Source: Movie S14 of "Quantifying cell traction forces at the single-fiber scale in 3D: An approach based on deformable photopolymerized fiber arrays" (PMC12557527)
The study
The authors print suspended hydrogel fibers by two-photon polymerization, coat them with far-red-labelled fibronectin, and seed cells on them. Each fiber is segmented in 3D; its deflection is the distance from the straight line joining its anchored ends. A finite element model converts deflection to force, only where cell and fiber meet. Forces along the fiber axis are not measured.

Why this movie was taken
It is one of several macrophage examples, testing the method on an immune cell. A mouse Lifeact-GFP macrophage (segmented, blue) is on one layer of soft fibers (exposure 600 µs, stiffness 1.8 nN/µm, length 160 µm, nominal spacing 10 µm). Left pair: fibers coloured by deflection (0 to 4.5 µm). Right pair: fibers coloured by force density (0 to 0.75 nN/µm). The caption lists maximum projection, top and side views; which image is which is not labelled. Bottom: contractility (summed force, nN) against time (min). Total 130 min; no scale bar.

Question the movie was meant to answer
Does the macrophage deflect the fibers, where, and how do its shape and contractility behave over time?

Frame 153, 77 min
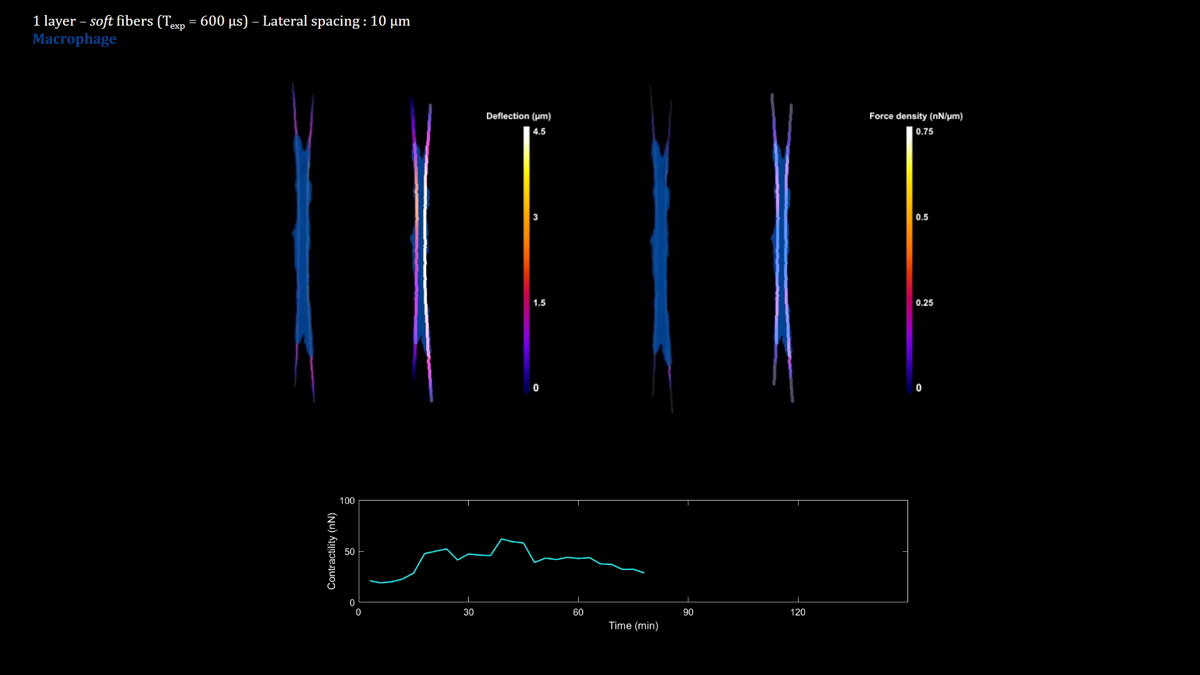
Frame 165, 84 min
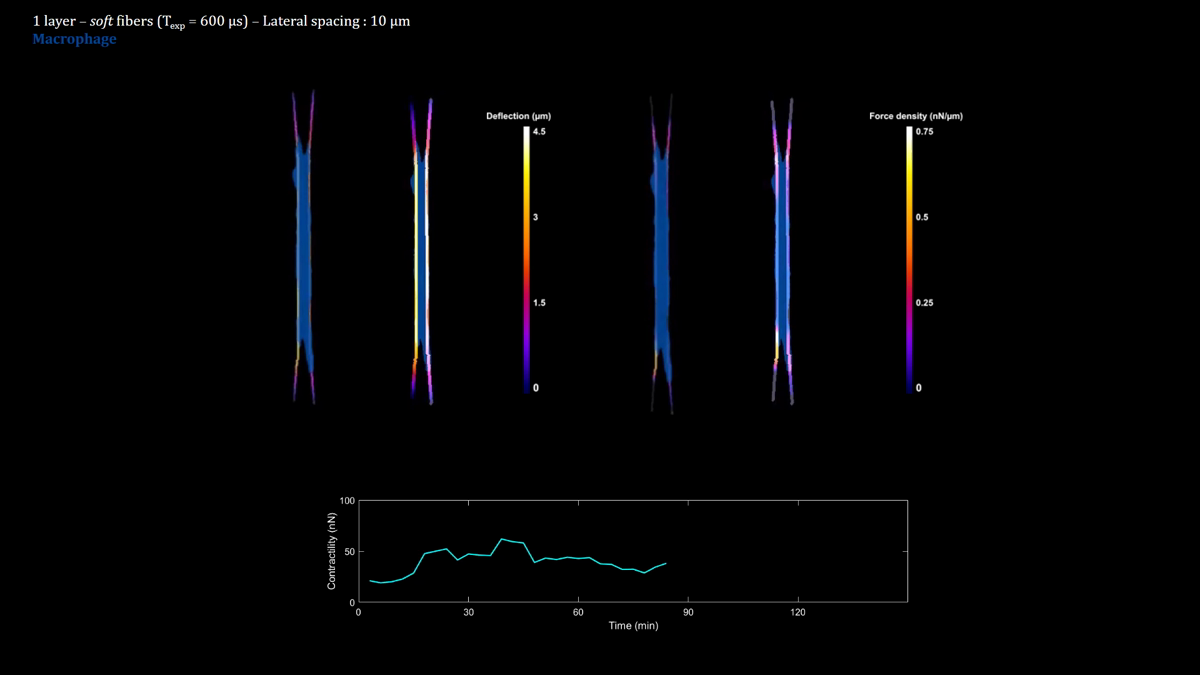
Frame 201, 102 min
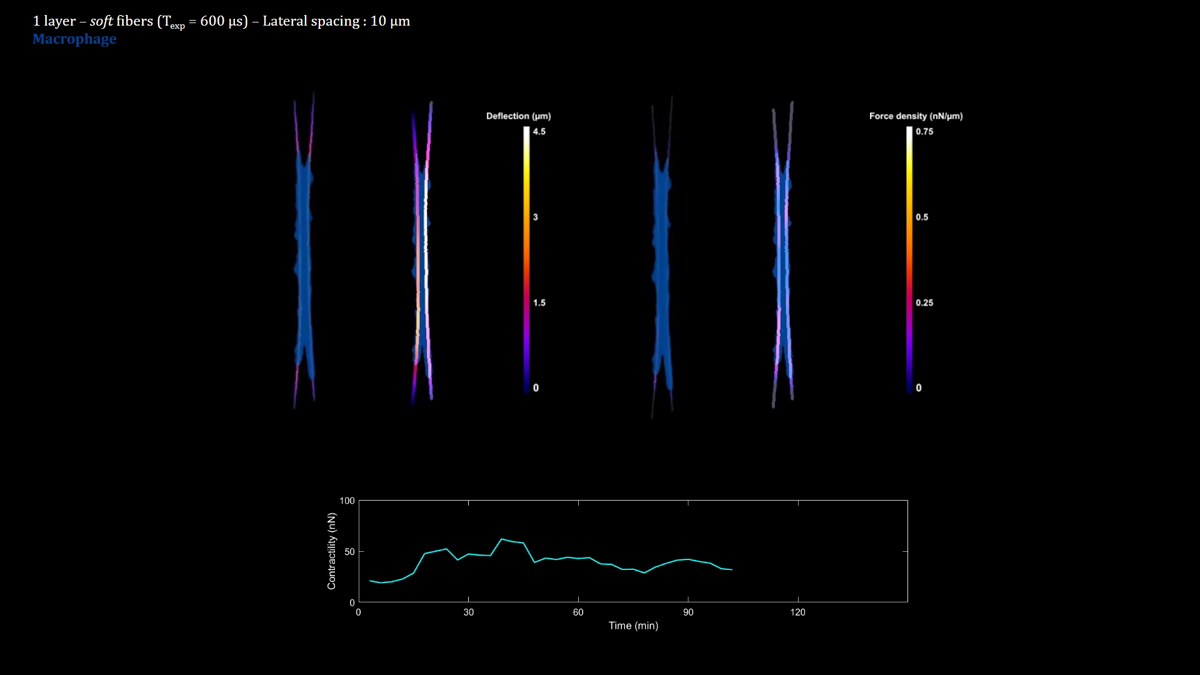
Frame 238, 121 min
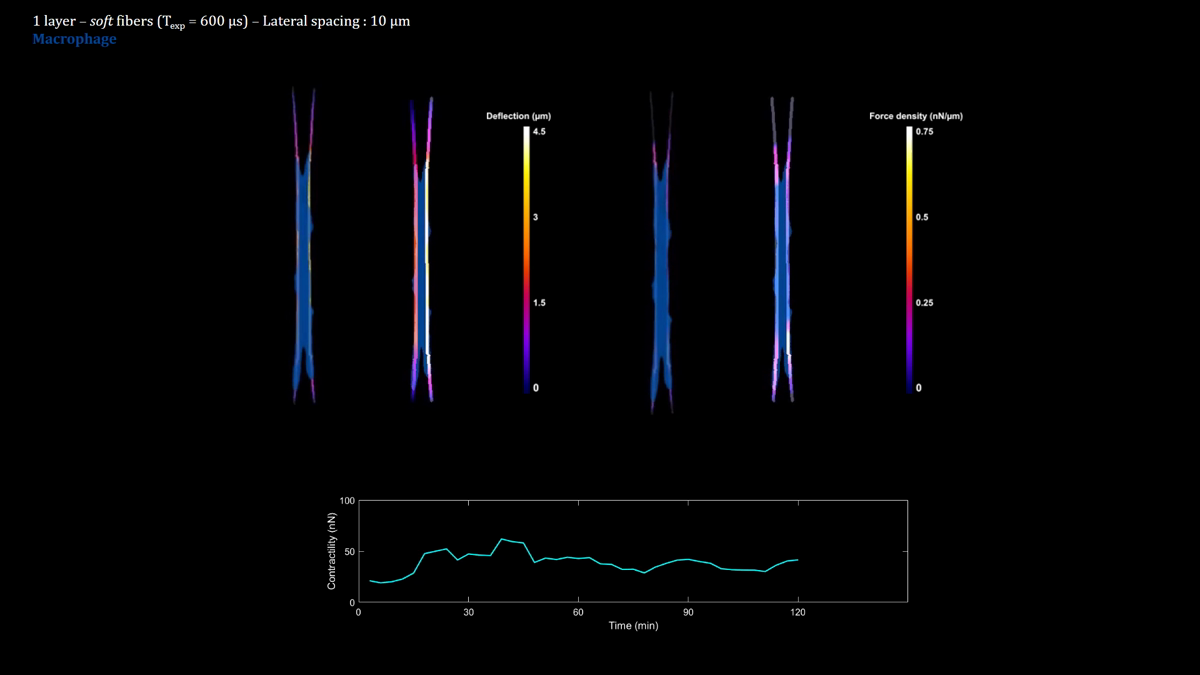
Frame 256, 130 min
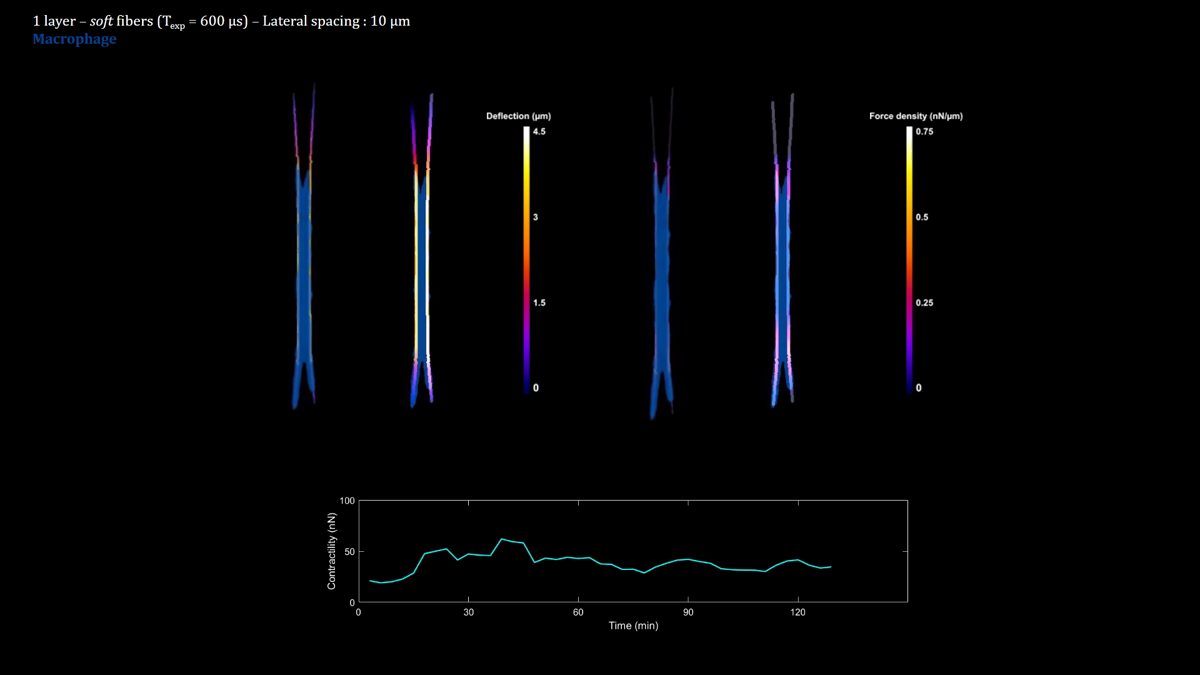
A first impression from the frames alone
The cell may walk along the fiber pair by alternating which fiber carries the leading arm. Seen: until about 74 min, the arm on the less deflected fiber reaches furthest at this end. Between 71 and 84 min the arm on the partner fiber overtakes it and keeps the lead to about 102 min, advancing roughly 30 µm in total (scaled from the 10 µm fiber spacing). It then nearly stalls while the arm on the less deflected fiber advances by a similar distance, takes the lead around 108–111 min and reaches the end of the visible fiber. The rear arms and both wedges follow. The notes treat these as separate arm changes plus a creep. Inference: protrusion may be gated so that one fiber acts as foothold while the other is explored, a stride-like alternation rather than one front advancing on both fibers. Only about one and a half strides are visible, so chance is a real alternative.

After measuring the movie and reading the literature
Macrophage's two front arms advanced in turn, then together
One macrophage stretched between two soft fibers pushed its front arm forward on one fiber, then about 20 minutes later on the other, but two of its four advances used both arms at once, so a true left-right stride is not shown.

Does this macrophage walk along its two fibers by moving one front arm at a time? That cannot be settled here: it needs many two-fiber cells and a signalling reporter, and the tests possible on this one cell do not separate a stride from chance.

The timing the first reader described is largely right. The file holds 43 time points at 3-min spacing. I traced the cell mask on each fiber in two renderings. The left arm led until 72 min. From 72 to 87 min the right arm advanced 28 µm. From 96 to 105 min the left advanced 19.5 µm while the right stayed put, and the lead returned at 105 min. But both arms stalled from 105 to 117 min and then advanced together (10.2 and 7.8 µm), as they had at 3-12 min. Two of four bursts were single-arm, two were joint. The 'less deflected fiber' flickers in colour and cannot identify a foothold.

In S14, large steps coincide about as often as chance predicts, and shuffled velocities give as many lead changes in about 40% of trials. Tip velocities are uncorrelated over the whole movie and weakly negative late; overlapping windows make this look stronger, to -0.73, which I do not trust. The test has little power, so the idea stays open.

Other macrophages are mixed, one cell per movie. In S16, on stiffer fibers, both arms advanced at 84-96 min, then the leader slipped back while the other overtook it, then both advanced, mainly the first (p about 0.05). In S15, on three fibers, a long left arm retracted and the right then grew. In S13 tips moved together, partly through a shared retraction. One exchange occurs in 2 of 3 other cells; a repeated stride in none.

My reading is that arms extend in bursts, independent or loosely competing, with the lagging arm catching up. What triggers a burst is untested. I give a gated stride about one in ten.

The paper mentions only 'dynamic protrusions'; Fig. 4E shows an arm swap in the S15 condition without comment. The nearest work, PMC12757058, describes competing, seesawing arms in macrophages and endothelial cells on branched networks; PMC2668753 reports left-right alternation of Dictyostelium pseudopods. What is left as new is small: in this one cell of four, the resting arm held its place while the other extended.

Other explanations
1. Strict stride, one fiber as foothold while the other is explored (about 10%). For: right then left in S14; overlapping-window correlations in S14 down to -0.73; shift fraction 0.05 from 69 min. Against: 2 of 4 S14 bursts are joint; both arms stall together at 105-117 min; chance reproduces the reversals; 0 of 3 other cells repeat a stride. No foothold is measured: axial force is not recovered and deflection colour flickers.
2. Independent bursts, chance (about 37%, inside the best-explanation family). For: coincidences at the chance rate. Against: S16 and S15 lean negative. The test is weak: S15's visible left-right swap gives only r = -0.34 (17% of shifts as low), so failing to reject chance does not prove it.
3. Loose competition or catch-up (about 38%, inside the family). For: S15, S16, and published competing arms. Against: S14's resting arms barely retract (-3.5 and +0.2 µm); S13 and S16 at 84-96 min co-move.
4. Segmentation artefact (about 5%): a dim arm crossing the mask threshold; the right arm gains about 15 µm in one interval (72-75 min). Against: the advances span several points and persist; quiet-period jitter is 0.4-1 µm. The panels share one mask, so their agreement does not test segmentation.
5. Anchor or end effect (about 10%): the right arm rests about 10-12 µm short of the visible end from 90 to 120 min. Against: it later moves on.

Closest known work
Nearest, opened: PMC12757058. Bone marrow-derived macrophages and HUVECs on adhesive hexagonal networks; arms compete and protrusive activity seesaws until one direction wins (seesaw measured in HUVECs, simulated for macrophages). Same: arms of one cell on separate tracks, activity passing between them. Differs: junctions force a choice; here two parallel suspended fibers. Left as new: per-fiber tip timing of one macrophage on two parallel fibers, with the resting arm kept in place (1 of 4 cells).
PMC2668753 (opened): Dictyostelium split pseudopods alternate right/left about 3 times more often than they repeat a side. Differs: free 2D amoeboid cells, many pseudopods.
PMC5809563 (opened): glioma cells on two parallel suspended fibers are faster and more persistent than on one; centroids only in the passages read.
PMC7374753 (opened): fibroblasts on force-sensing parallel fibers; lateral protrusions, no tip alternation in the passages read.
PMC10150694 (abstract only): neutrophil competing fronts. PMC10553818 (abstract only): local negative feedback of Rac.
Title-and-abstract searches found no paper on the two leading tips of one cell on two parallel fibers; the search is not exhaustive.

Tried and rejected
Against my reading: S14 overlapping-window correlations from 69 min reach -0.62 (12 min) and -0.73 (15 min), with no circular shift as low. I do not rely on them: windows overlap, n is 16-17, several windows were tried, and over the whole movie they are -0.06 and -0.13. S15 middle/right is -0.31 to -0.36 (at most 3% of shifts as low), which favours competition, but left/middle is +0.23 to +0.33. S16 is -0.41 to -0.69 depending on window.
Lagged correlation showed no clear structure. Frames were not pooled as samples. Deflection colour as a foothold marker was rejected because it flickers. The first S16 column trace missed the bent right arm and was replaced by a half-split on two panels; its -0.80 is discarded. S13 and S15 used fixed columns, so they are approximate; S13's positive value includes a shared retraction at about 42-69 min, and its left tip sits at the tracing limit from about 105 min, so later exchange there is untestable. Fibroblast and HUVEC movies were not opened (15-min steps, two layers).

